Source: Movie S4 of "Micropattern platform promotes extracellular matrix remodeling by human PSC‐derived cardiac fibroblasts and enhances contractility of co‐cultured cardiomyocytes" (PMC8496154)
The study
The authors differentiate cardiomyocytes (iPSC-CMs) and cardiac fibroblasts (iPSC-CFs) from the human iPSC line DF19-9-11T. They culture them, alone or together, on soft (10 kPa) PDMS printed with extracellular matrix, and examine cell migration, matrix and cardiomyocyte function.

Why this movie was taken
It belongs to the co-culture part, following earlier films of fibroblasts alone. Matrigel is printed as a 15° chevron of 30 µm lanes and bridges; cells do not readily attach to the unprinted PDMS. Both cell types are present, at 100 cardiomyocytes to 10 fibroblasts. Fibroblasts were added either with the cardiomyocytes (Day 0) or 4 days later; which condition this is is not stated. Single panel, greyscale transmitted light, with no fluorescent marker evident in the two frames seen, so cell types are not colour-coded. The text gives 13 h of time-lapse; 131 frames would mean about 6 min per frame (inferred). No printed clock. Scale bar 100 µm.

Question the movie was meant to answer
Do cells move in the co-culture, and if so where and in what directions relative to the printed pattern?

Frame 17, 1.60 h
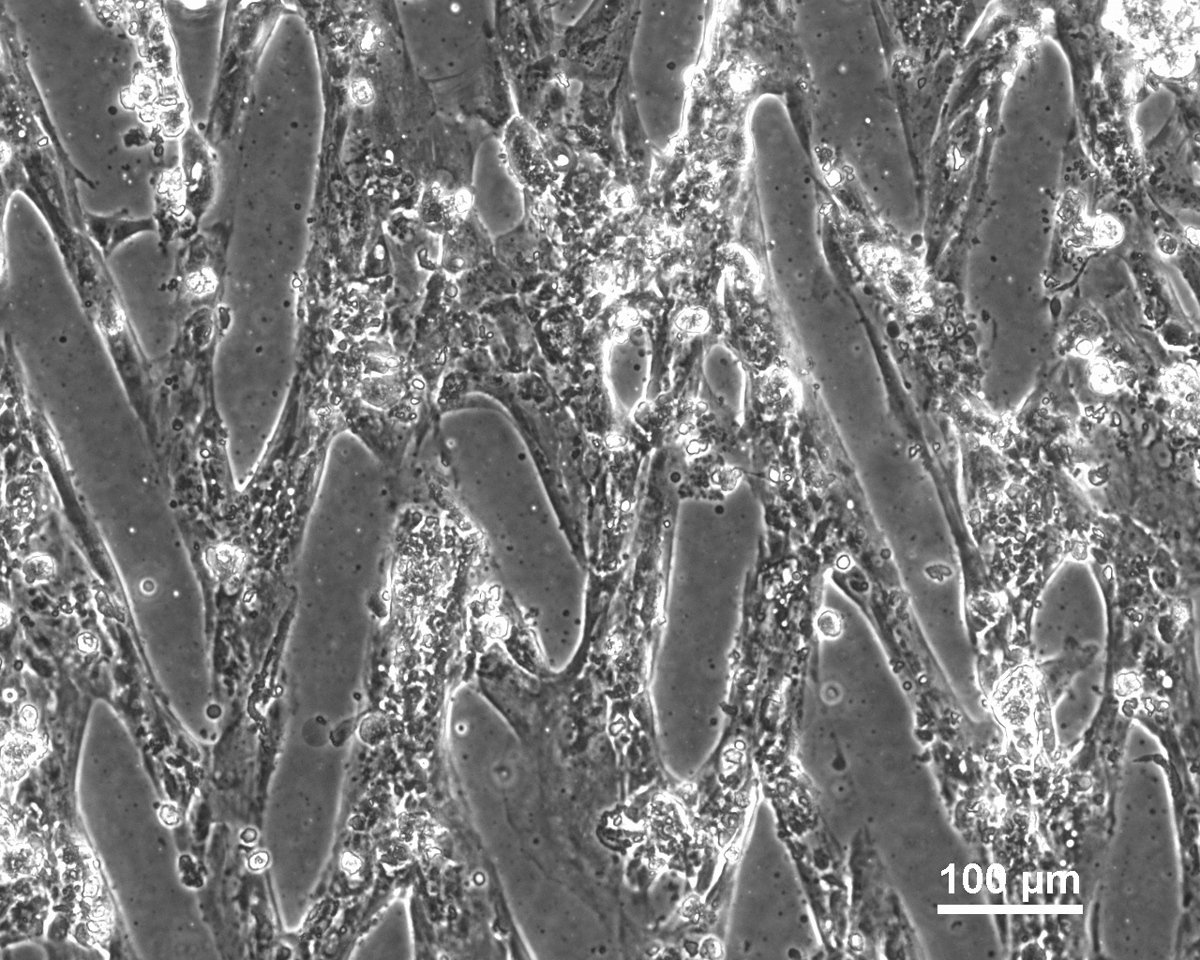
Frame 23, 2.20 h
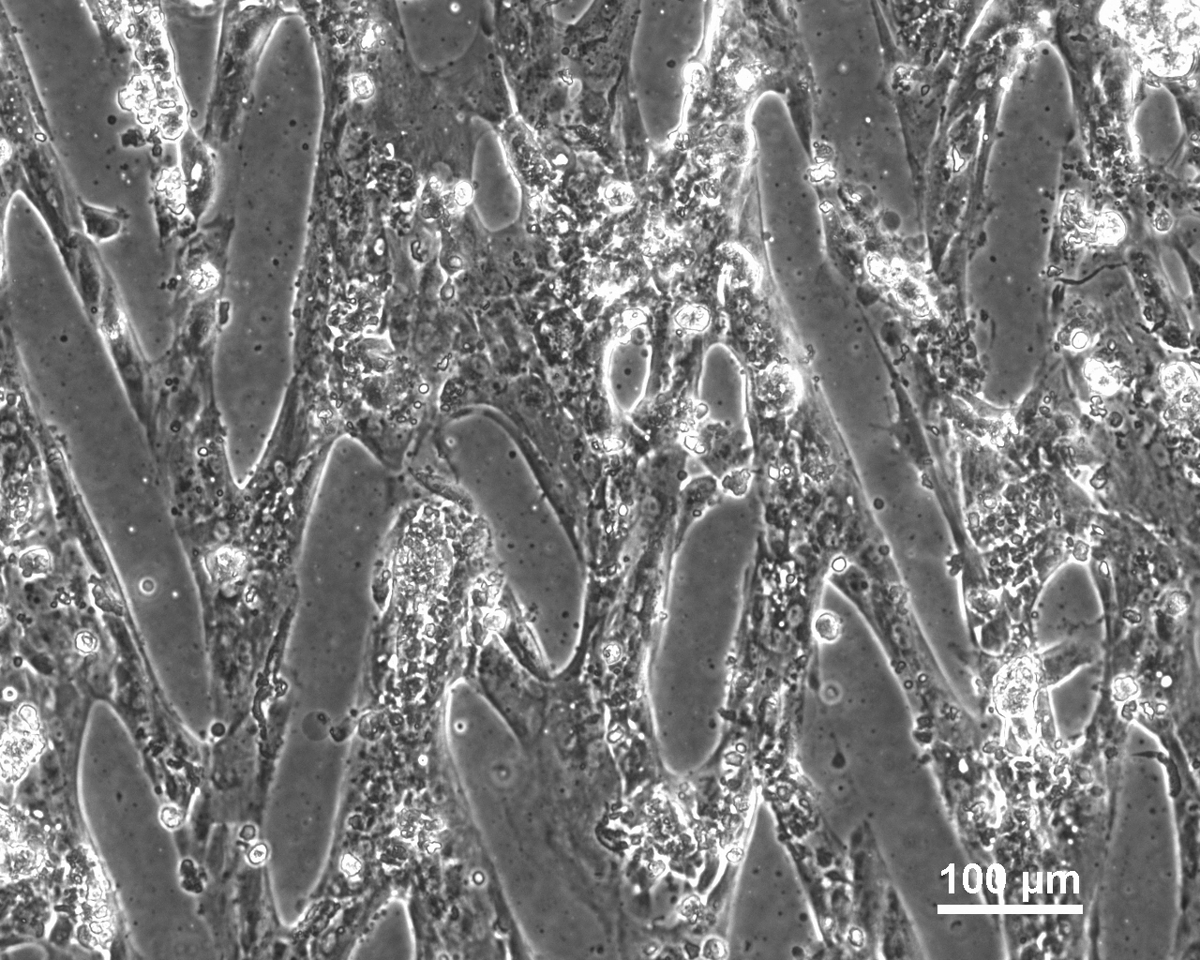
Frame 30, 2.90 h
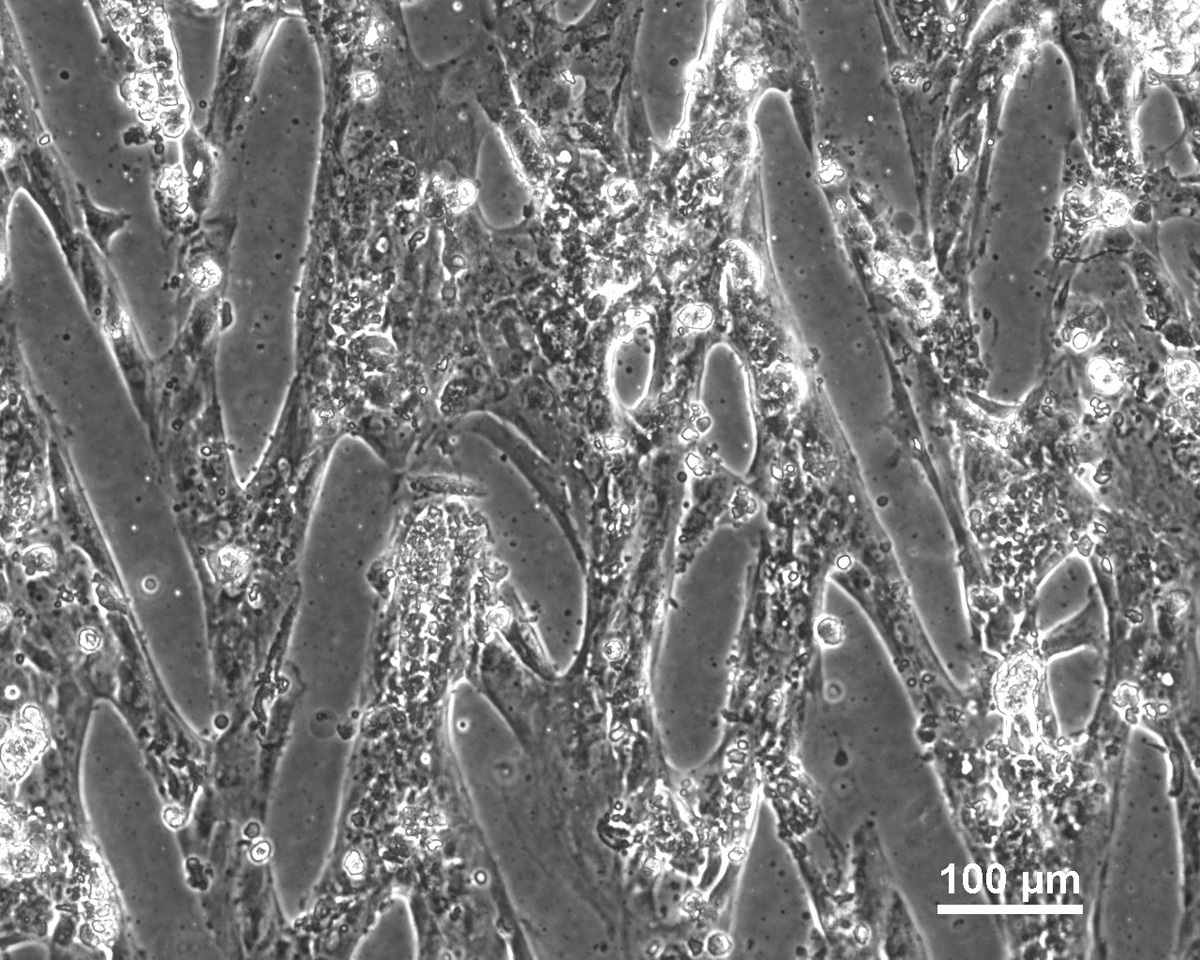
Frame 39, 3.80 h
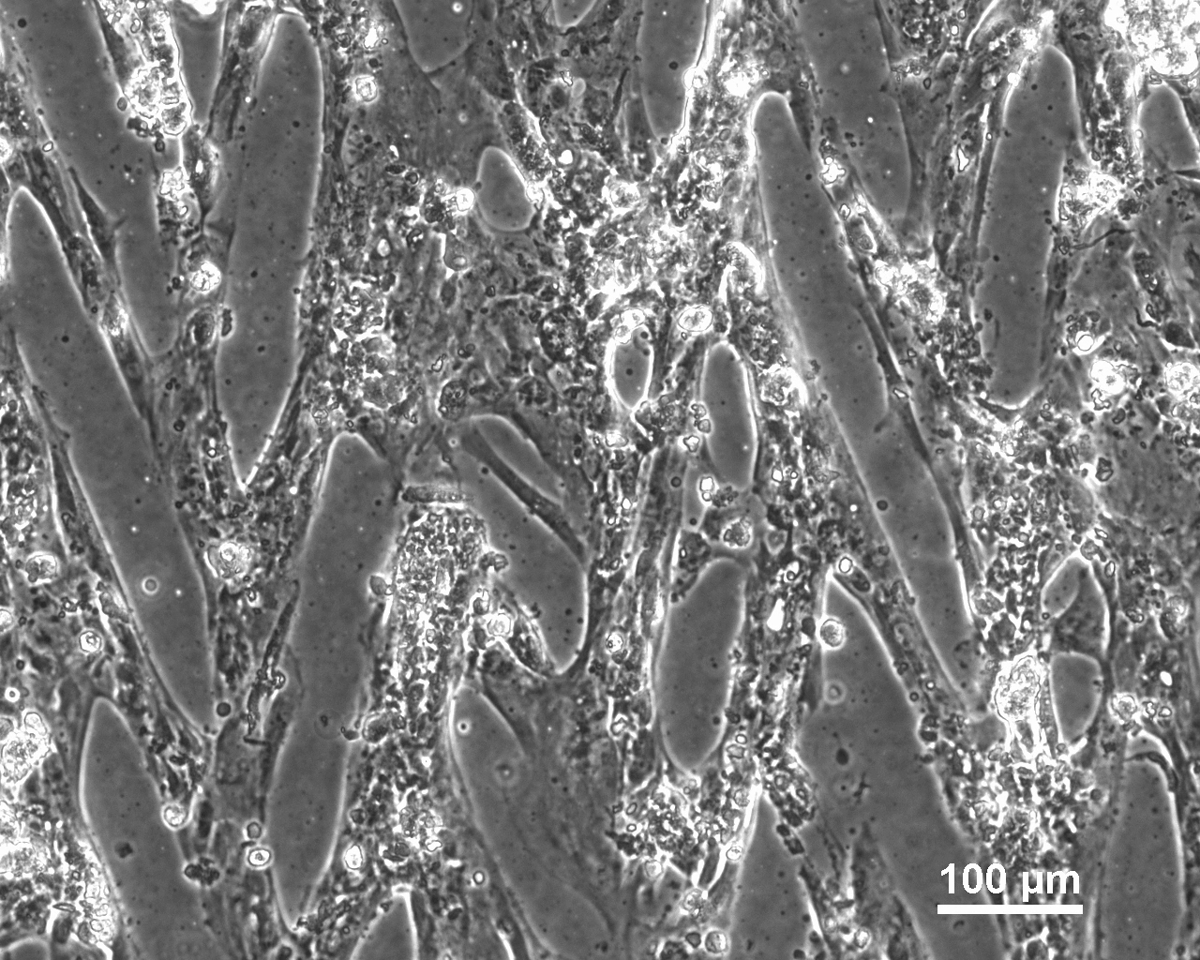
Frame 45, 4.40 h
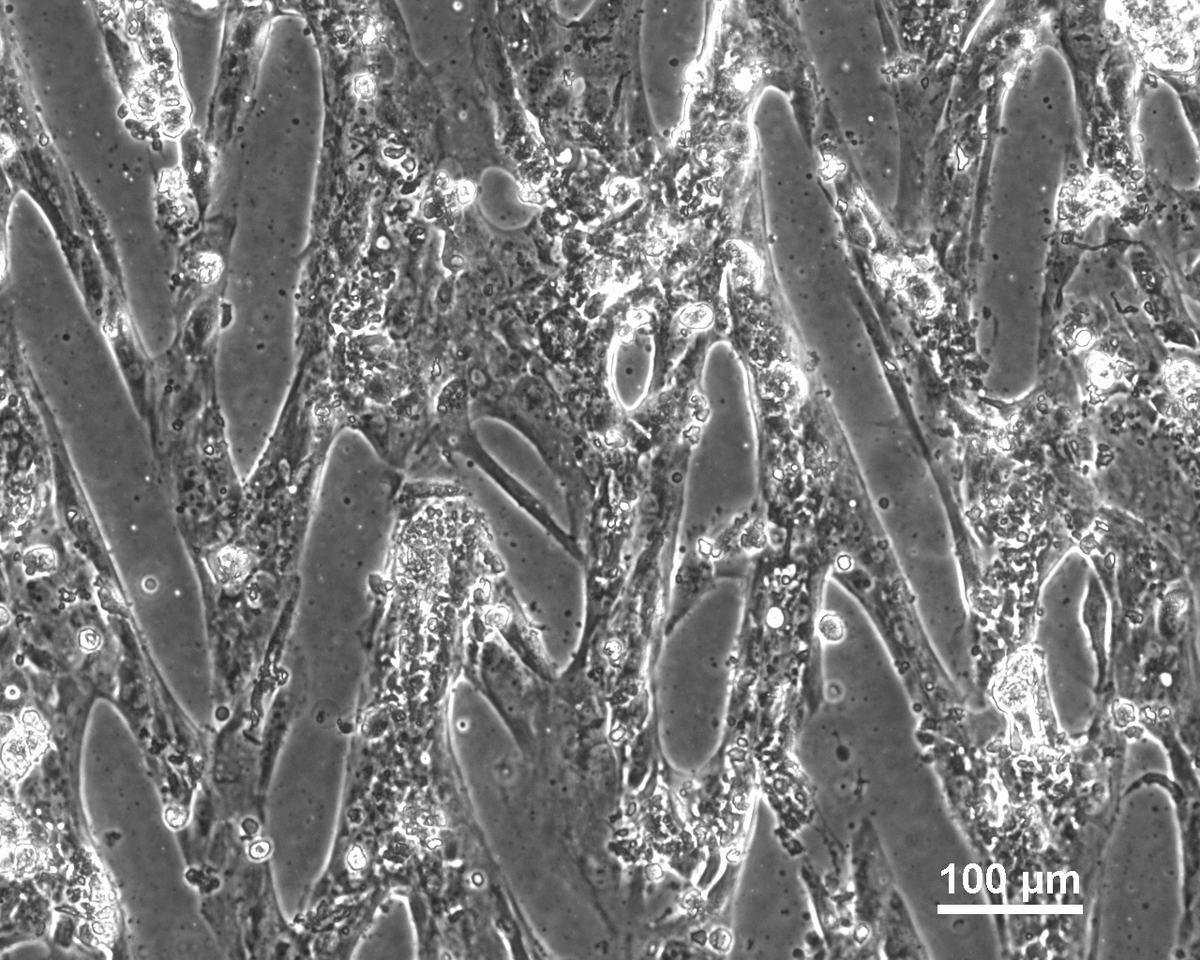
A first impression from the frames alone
A suspended bridge travels most of the island's length in one direction for about 9 h, then reverses several times faster. Seen: the notes report this bridge in pieces. Across the whole movie its bright bodies move from near the upper end (about 1.6-1.8 h) almost to the lower tip (about 9.5 h), roughly 170-180 µm judged by eye from the contact sheets. The largest steps fall around 6.4-7.0 h. After the 11.7-11.9 h release they return upward by roughly 90 µm in little more than 1 h. Inference: a cell anchored on two Matrigel lanes may crawl along them like a trolley on two rails, its two ends advancing while its body hangs over PDMS. The fast return looks like recoil or contraction toward the surviving anchor. This long, persistent displacement is at odds with the summary's impression of mostly reversing motion. Alternatives are successive different cells taking over the bridge, or neighbours in the lanes towing it.

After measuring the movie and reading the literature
A cell straddling two lanes travels, then retreats
In one bare gap of one movie, a thin cell bridge carried bright debris about 170 µm in one direction over roughly 8 hours, stalled for 2 hours, let go of one side, balled up and was drawn about 100 µm back in just over an hour.

What could not be tested comes first. The two lane attachments were not tracked directly, there is no label to tell one cell from two or fibroblast from cardiomyocyte, and nothing shows whether the sheet hangs free of the PDMS. Everything below rests on one bridge in one movie.

In the right-of-centre bare island, a thin cell sheet spans the gap between two lanes and carries bright lumpy material. The reader's account of its movement holds. A kymograph shows a continuous descending band, a plateau and a steep return. One recognisable clump moves 174 µm between frames 17 and 99 at 22 µm/h, fastest at 5.9-6.9 h. The void ahead closes while the one behind opens, so the sheet moves, not only debris. Drift is under 5 µm, and 135 other features move a median of 6.6 µm, making towing unlikely. The trip is not perfectly one-way: the clump wavers in frames 15-22 and the leading edge pauses in frames 47-53.

The bridge then stalls for about 2 h near the narrowing tip. Between frames 118 and 119 its right side lets go; the body gathers on the left lane, becomes a bright sphere with a tail up that lane, and goes back 104 µm at a mean 89 µm/h.

The trolley idea fits. The sheet advances on both sides of the gap axis, and its free edges are concave. Its outward speed, 0.37 µm/min, is ordinary for these fibroblasts (0.28-0.33 µm/min). Early frames may show two sheets merging.

The return slows as it goes, and an exponential fits better than a line, but with a 2.2 h time constant. That suggests slow contraction or rounding rather than a snap; the cause is untested. The clefted, multi-lobed body at the end leaves division or blebbing open.

Repetition: 0 of 2 other crossed islands and 0 of 2 testable movies show the sequence. S03 has a partial resemblance by eye; S05's phase layer is frozen.

The paper already reports lane-edge migration and occasional lateral bridging. Supplementary figures were not opened. Fibroblasts bridging parallel fibres at similar spacing, unstable late on, are known, as are recoil and rounding after adhesion loss. What is left is the sequence of long travel, stall, one-sided release and return, once. Next: sparse nuclear and membrane labels, anchor tracking and side-view imaging.

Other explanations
1. Successive cells take over the bridge (about 18%). For: in frames 25-40 the left granular lamella and the right clump sit in what look like separate sheets, a rear connection lets go at frames 38-40, and two clumps merge by frames 64-70. Against: no break in the leading edge or in the clump's track. 2. Two cells moving together throughout (about 17%): not excluded. 3. Towing by neighbours or lane contraction (under 5%): other features move a median of 6.6 µm. 4. Drift or display artefact (under 1%): checks. 5. Loose debris only (under 3%): void edges move with the clump. 
Return phase alone: detachment rounding with contraction about 55%; mitotic rounding about 25% (smooth sphere in frames 124-126, clefted at 127-128, multi-lobed at 129-131; no chromosomes visible, adhesion loss comes first); blebbing or dying cell about 20%.

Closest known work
Nearest opened: PMC12300551 (passages read): skin fibroblasts bridge parallel electrospun fibres, none above 60 µm spacing; edge and membrane tension are followed as bridging cells migrate between two fibres and rise at the end, called an unstable bridging state. Same: a cell bridging two rails with concave edges and late instability, at a similar gap (here about 38-50 µm, tapering to about 28 µm, where measurable). Left as new here: about 170 µm of travel, a 2 h stall, one-sided release and return, in one cell on printed lanes in cardiac co-culture. PMC8496154 (source, passages read): lateral bridging and lane-edge migration. PMC7357833 (passages read): myofibroblasts avoid gaps and protrusions across them are often short lived; differs, this bridge lasts hours. PMC6414652 (passages read): adhesion failure causes matrix recoil and rapid forward translocation; differs in direction, speed and substrate. PMC10165398 (passages read): partial adhesion loss triggers interphase rounding in about 15 min, resembling mitotic rounding; enzyme-induced. PMC7511357 and PMC11062138: not opened, search abstracts only.

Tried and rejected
Drift and intensity artefacts: too small. Lane towing: other features barely move. S05 phase tracking returned exactly zero because the layer is a still, so it says nothing about immobility. Leading-edge finding failed on the image-right side (side A); my earlier draft said left, which was wrong. Automated gap width failed at several positions (zeros). Template track after about frame 121 replaced by the kymograph-peak track. Straight-line return: my earlier draft stressed linearity, but the exponential fits better; rapid elastic recoil is still unsupported because of its long time constant.

